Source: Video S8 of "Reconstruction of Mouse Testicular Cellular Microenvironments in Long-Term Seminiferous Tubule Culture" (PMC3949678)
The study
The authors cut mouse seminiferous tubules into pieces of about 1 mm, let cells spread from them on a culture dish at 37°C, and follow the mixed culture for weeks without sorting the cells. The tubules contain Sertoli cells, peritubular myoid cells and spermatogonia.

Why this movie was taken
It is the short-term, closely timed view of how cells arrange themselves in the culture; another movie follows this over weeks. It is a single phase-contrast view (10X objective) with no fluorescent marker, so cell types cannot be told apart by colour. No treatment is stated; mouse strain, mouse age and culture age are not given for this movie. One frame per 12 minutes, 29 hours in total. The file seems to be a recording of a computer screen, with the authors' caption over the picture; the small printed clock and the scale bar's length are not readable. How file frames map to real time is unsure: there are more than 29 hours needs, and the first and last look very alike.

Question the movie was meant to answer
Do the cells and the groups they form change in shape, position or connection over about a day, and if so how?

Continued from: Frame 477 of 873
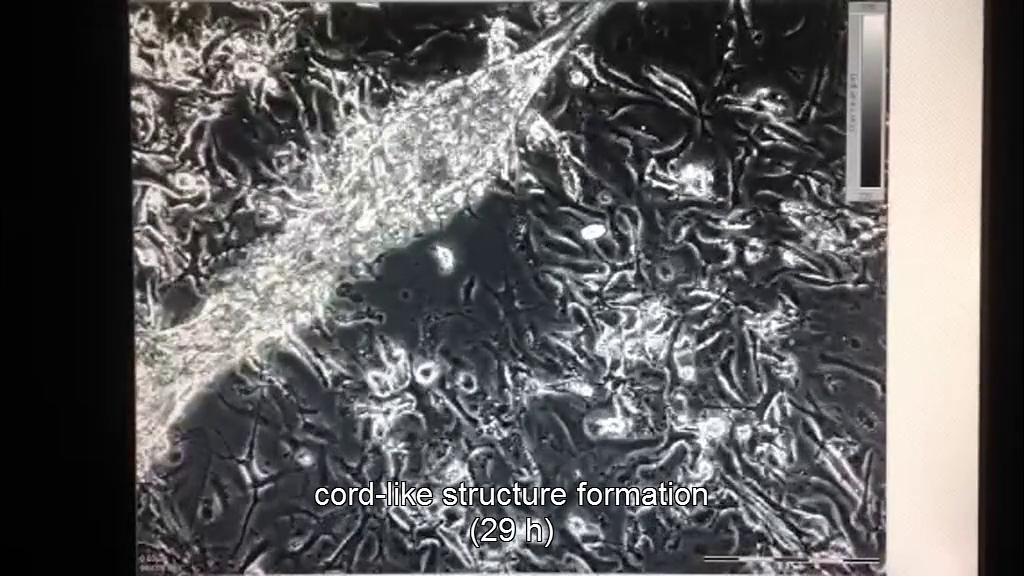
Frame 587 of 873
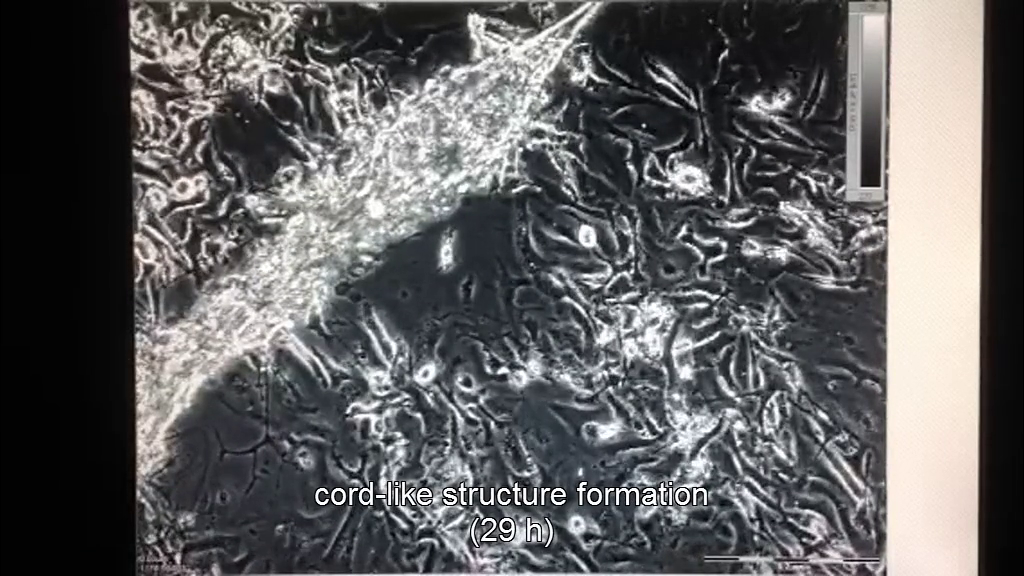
The cord has largely stopped narrowing and is now rearranging under load. Its lower flank barely retreats, while the interior dark patch and a bright body within the mass drift toward the strand and upper side. The refractile cells in the layer beneath stay put, so axial pull probably continues after the edge has settled. Both end connections persist.

Attachments are remodelling around this stable outline. The compact body left by the tongue stretches into a spindle pointing at the cord, either respreading or being drawn out by its tether. At the strand's root, cells fan outward from the shoulder, and a cell on the upper side becomes a triangular web joined to the strand, perhaps an added anchor. Near the waist, a bent cell lengthens from the edge, then lies apart as a straight spindle still aimed at it, suggesting release.

The upper margin becomes better defined and beaded with rounded bodies, probably loose cells gathered against it. The star-shaped cell briefly compacts, then respreads; the bright oval cell becomes ring-like without a clear division.

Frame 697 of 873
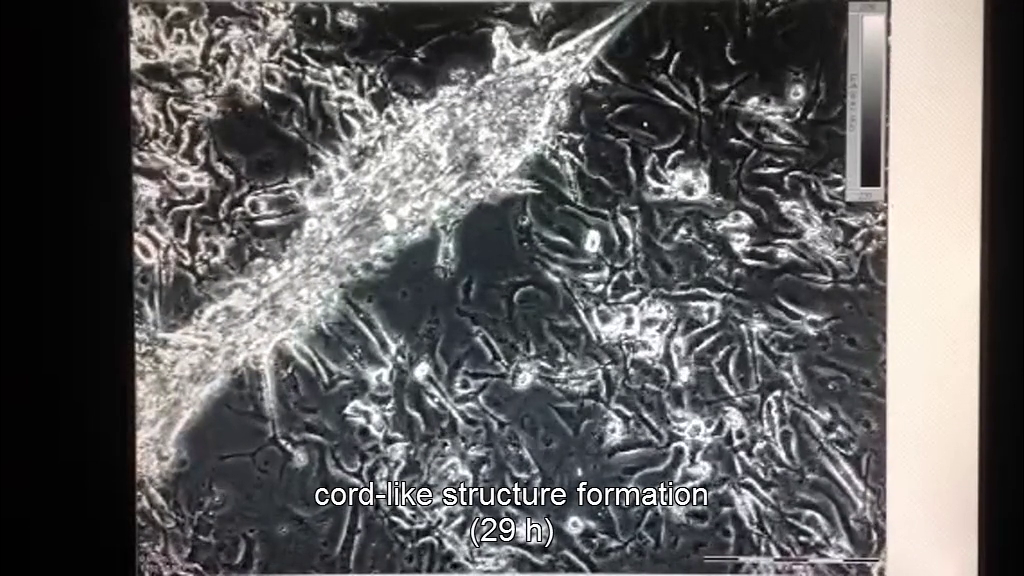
The cord swings partway back toward its lower side, giving up some of the ground it had gained, without becoming clearly narrower. Both margins move in the same direction: the upper one draws in along most of its length and leaves separate cells on the dish, while the lower one advances over the edge of the bare ground by about as much. The shift is larger at the strand end than near the second dense region. Surface streaks run more nearly parallel to the long axis, as expected if cells and matrix align under tension.

The strand swings away from the upper side, mostly in the second half of the interval, and its root and the adjoining tissue follow, while rounded cells in the surrounding layer stay put. The earlier movement was toward the upper side, so the balance of pull has probably changed, perhaps through a shifting anchorage beyond view or some loss of pull on the upper side.

The shoulder withdraws from its fan of cells, leaving a few points still attached. As the lower edge nears the spindle from the old tongue, the spindle forks and meets it again. Near the waist, a long process now runs from the edge to cells beside the star-shaped cell, a possible new tether. Side contacts thus still turn over while both end connections persist.

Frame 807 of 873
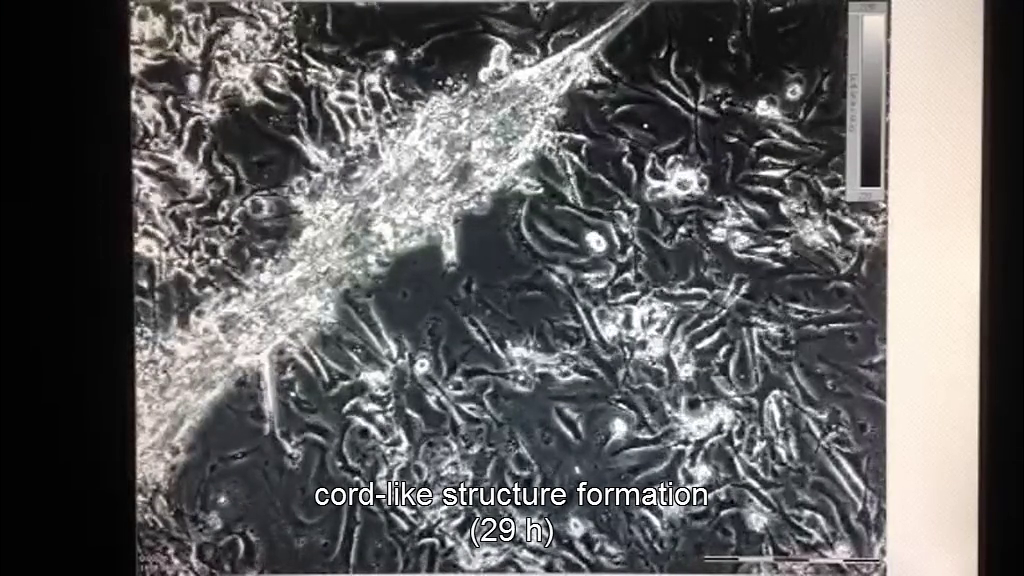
The cord now largely holds its course and changes mainly at its contacts and upper border. Its waist and both end connections persist, so tension and resistance are probably close to balanced again. It is not fully at rest: tissue at its strand end slips a little back from the strand, largely in one 12-minute step early in the interval, and the strand moves with it, probably as a local hold loosens. Toward the waist, the upper margin frays, and more spindle cells stand apart beside it. The long surface streaks give way to a granular texture, perhaps through cell rounding or matrix rearrangement, though a focus change could also hide them.

The lower edge does not retreat. The former tongue stays joined to it as a short, blunt process, so this side contact has been regained and kept. Near the waist, the long process also remains straight and attached, strengthening its reading as a tether, while the star-shaped cell's arms fade.

The oval cell in the surrounding layer changes from ring-like to compact and bright without visible daughters. Having stayed rounded so long, it is less likely to be in ordinary mitosis than I suggested; arrest, loosening or death is plausible.

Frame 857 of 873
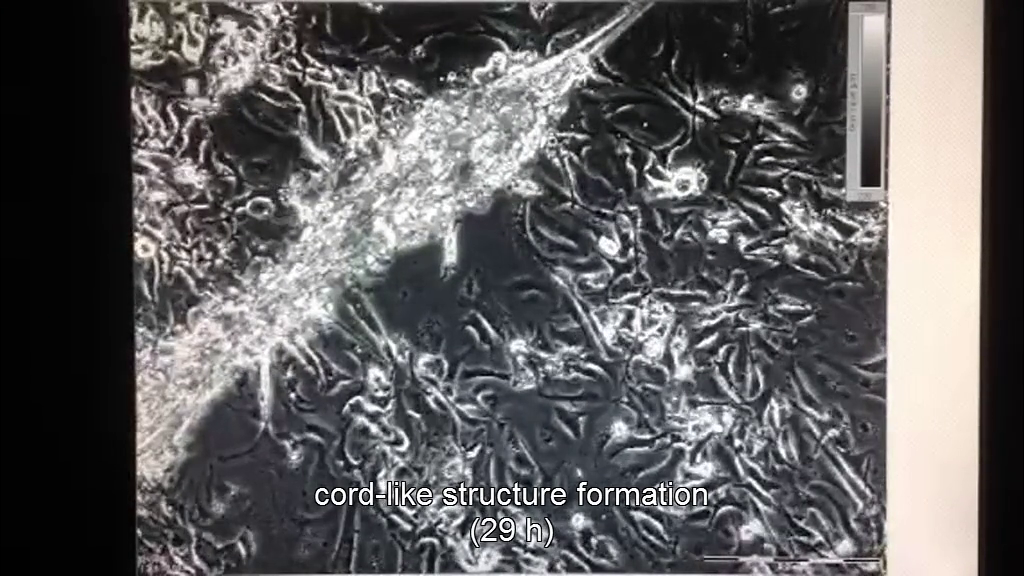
The cord now holds nearly steady while the cells around it keep reshaping, so contraction and anchorage probably remain close to balanced. Its lower flank neither retreats nor recoils, the ground beside it stays bare, and both end connections persist, as does the regained tongue contact. Failure to refill that gap suggests that surrounding cells are not migrating into it appreciably.

Its side contacts still turn over. The looped web beside the strand's root gradually flattens against the upper margin, plausibly being drawn into the cord. Near the waist, the long process stays attached to the edge, but its outer end becomes curved and forked. It is probably still a tether, with a grip that is shifting or partly slackening.

In the surrounding layer, a round cell near the star-shaped cell's position becomes broader and dimmer late on, suggesting respreading. The oval cell elongates and tilts, but still yields no visible daughters; this shape change makes death less certain without establishing division.

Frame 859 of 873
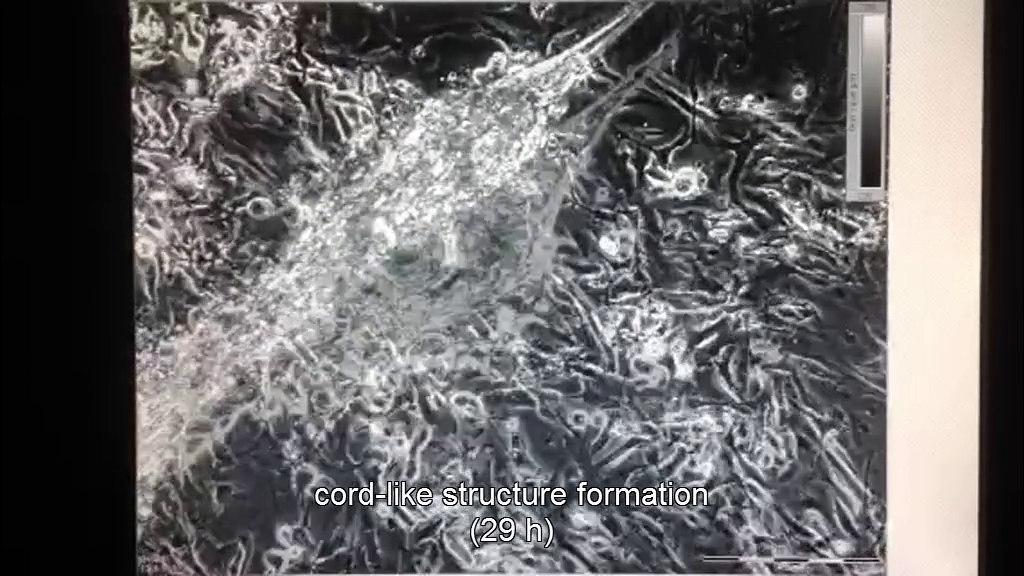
The cord has not re-expanded: the recording is restarting, and this frame lays the closing state over the opening one. Broad, multilayered tissue abruptly reappears across ground that the cord took most of the movie to clear, with the wide flank and second strand border of the early culture, while the regained tongue and patches of bare ground show through it as a fading remnant. Spreading cells would have to advance an edge across that gap, and a sudden loss of tension should make the tongue recoil, yet it keeps its position while the surrounding cells change all at once.

The state just before this jump is therefore the last reliable endpoint. Seen together, the two states show the net change: a broad wedge became a narrower cord, losing mainly its lower flank while keeping its connections at both ends, probably by actomyosin contraction against uneven adhesion. The large teardrop cell of the early culture reappears here only because the opening is replayed; the late culture had lost it.

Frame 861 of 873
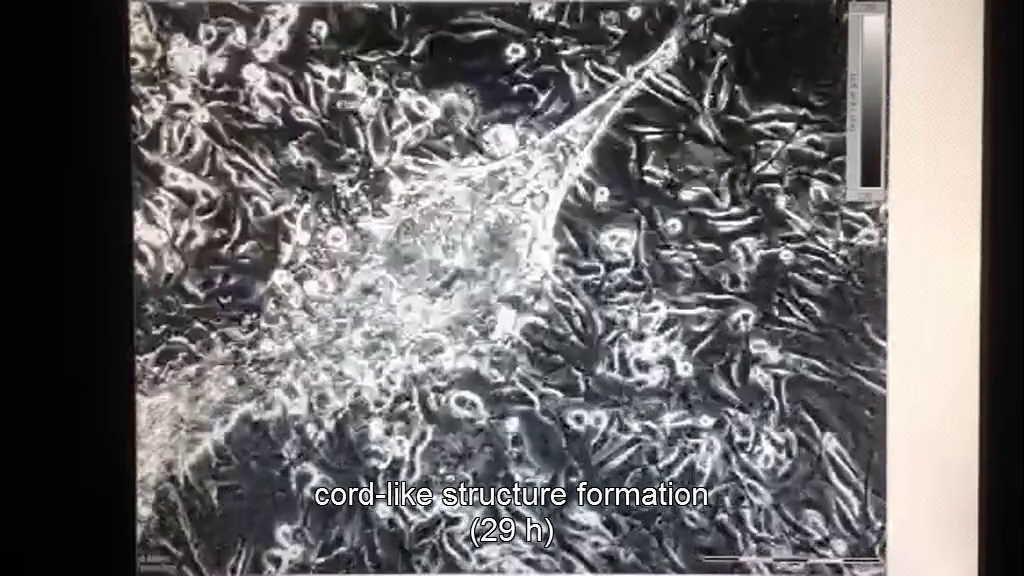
The culture is now back in its early arrangement, so this interval shows the recording restarting, not new behaviour by the cells. The granular cord vanishes in a single step, and the mass again has inward-curved margins meeting in a forked strand, with slender cells gripping its lower corner. No contraction or recoil could rearrange the cord and the whole surrounding layer at once.

Set beside the late cord, this opening state shows that the cord did not simply condense in place. Its upper part had come to lie over ground held here by separate spindle and rounded cells beyond the upper margin. The surrounding layer showed no overall drift through the pass, so the tissue itself was displaced sideways as its lower flank withdrew. Stronger pull or firmer anchorage on the upper side, with weaker grip below, would probably produce that.

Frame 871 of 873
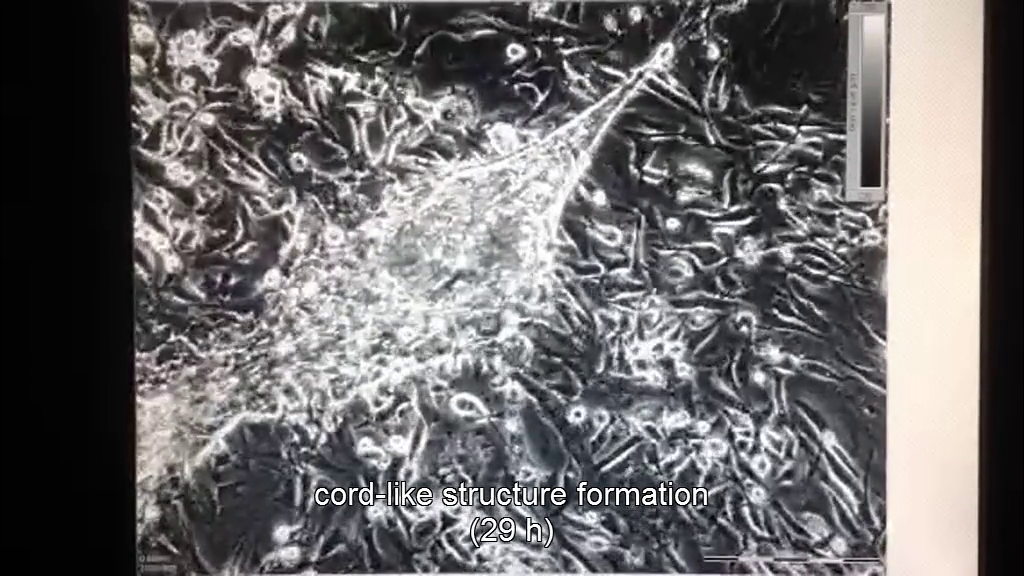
The mass is contracting again, because the restarted recording now replays the start of the process. The two borders of its forked strand close toward each other, and the ragged underside gathers into a clearer edge, especially near the second dense region. At the lower corner a bright, compact body shrinks and fades while slender cells still fan outward from the edge. Cells are probably being drawn together by actomyosin tension while their outer grips resist, as in the later retreat.

Beside the flank, an irregular bright cell rounds up, then becomes a teardrop with its tail toward the mass, perhaps respreading or being pulled. The interval covers no more than about two 12-minute steps, so these are early, quick changes in single cells.

A round cell now appears at the strand's tip, and the culture matches my opening view. That view was therefore not the start of the recording but about 24 minutes into it, and condensation was already under way.

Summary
A mixed layer of testis cells gathers part of itself into a cord, partly by condensing and partly by being moved bodily across the dish. Actomyosin contraction, carried through cell junctions and matrix, probably draws the multilayered mass together, while uneven grip on the dish and neighbouring cells decides which edges yield. Hours follow the recording's 12-minute steps, which run evenly; the file opens about 24 minutes in.

At frame 1 the mass is a broad wedge joined to a strand and a second dense region. By frame 147 (about 5 h) its lower corner has given way, and the mass has drawn away from the cleared ground and from the strand. By frame 215 (7 h) that withdrawal has stalled. It then reverses along the axis: until frame 389 (13 h) the strand half slides toward the strand while the other end hardly moves, so the mass lengthens into a cord. Two abrupt sideways swings toward the upper side, near 10 h and 13 h, leave bare ground beside the lower flank. By frame 697 (23 h) the cord has swung partway back without clearly narrowing. Until frame 857 (29 h) it is nearly steady, with both end connections intact while side contacts turn over. From frame 859 the recording restarts, so the broad mass at frame 871 is a replay, not re-expansion.

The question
Yes: the group changes shape, position and connections within about a day. The wedge becomes a longer, narrower cord (frames 1, 215, 389). It also moves toward the upper side, past a surrounding layer that shows no overall drift, and later returns part of the way (frames 389, 587, 697). Side contacts break, and some re-form, while both ends stay joined. Surrounding cells round up, elongate and respread, and one large refractile cell breaks down.

The movie answers whether this happens clearly, but how only partly. In rat testis cultures, Sertoli cells migrate toward clusters, and contractions of peritubular cells stretch clusters into cords (PMC3610873). The lengthening here fits that, but force, matrix and cell identity are not visible and migration may contribute. It shows one field, with condensation already under way at frame 1.

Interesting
1. Movement comes in bouts. At frame 305 the second-region end shifts by about a quarter of its width in one 12-minute step, and from frame 385 the strand end does so over about four steps; one tongue stays gripped while its neighbours withdraw (frames 391–477). Adhesion may hold back stored tension until it slips. I am confident of the jumps, since the surroundings stay still and no time is skipped, but less of the cause. Test with traction-force microscopy, paxillin imaging and blebbistatin.

2. Ground beside the lower flank stays largely bare from frame 389 to frame 857, although cells nearby reshape actively; the cord itself takes back only a narrow edge. The cord may have carried adhesive matrix away, or these cells may migrate little. The bareness is clear; the explanation is a guess. Stain for laminin and fibronectin, then recoat the gap or compare with a scratch in the same culture.

3. The strand persists while tissue first withdraws from it and then, from frame 215, slides toward it; it later swings sideways with its root. It may carry load from an anchorage beyond view and set the cord's axis. I am moderately confident. Cut it with a laser, measure recoil and later cord shape, and label myoid cells with α-smooth-muscle actin and Sertoli cells with SOX9.

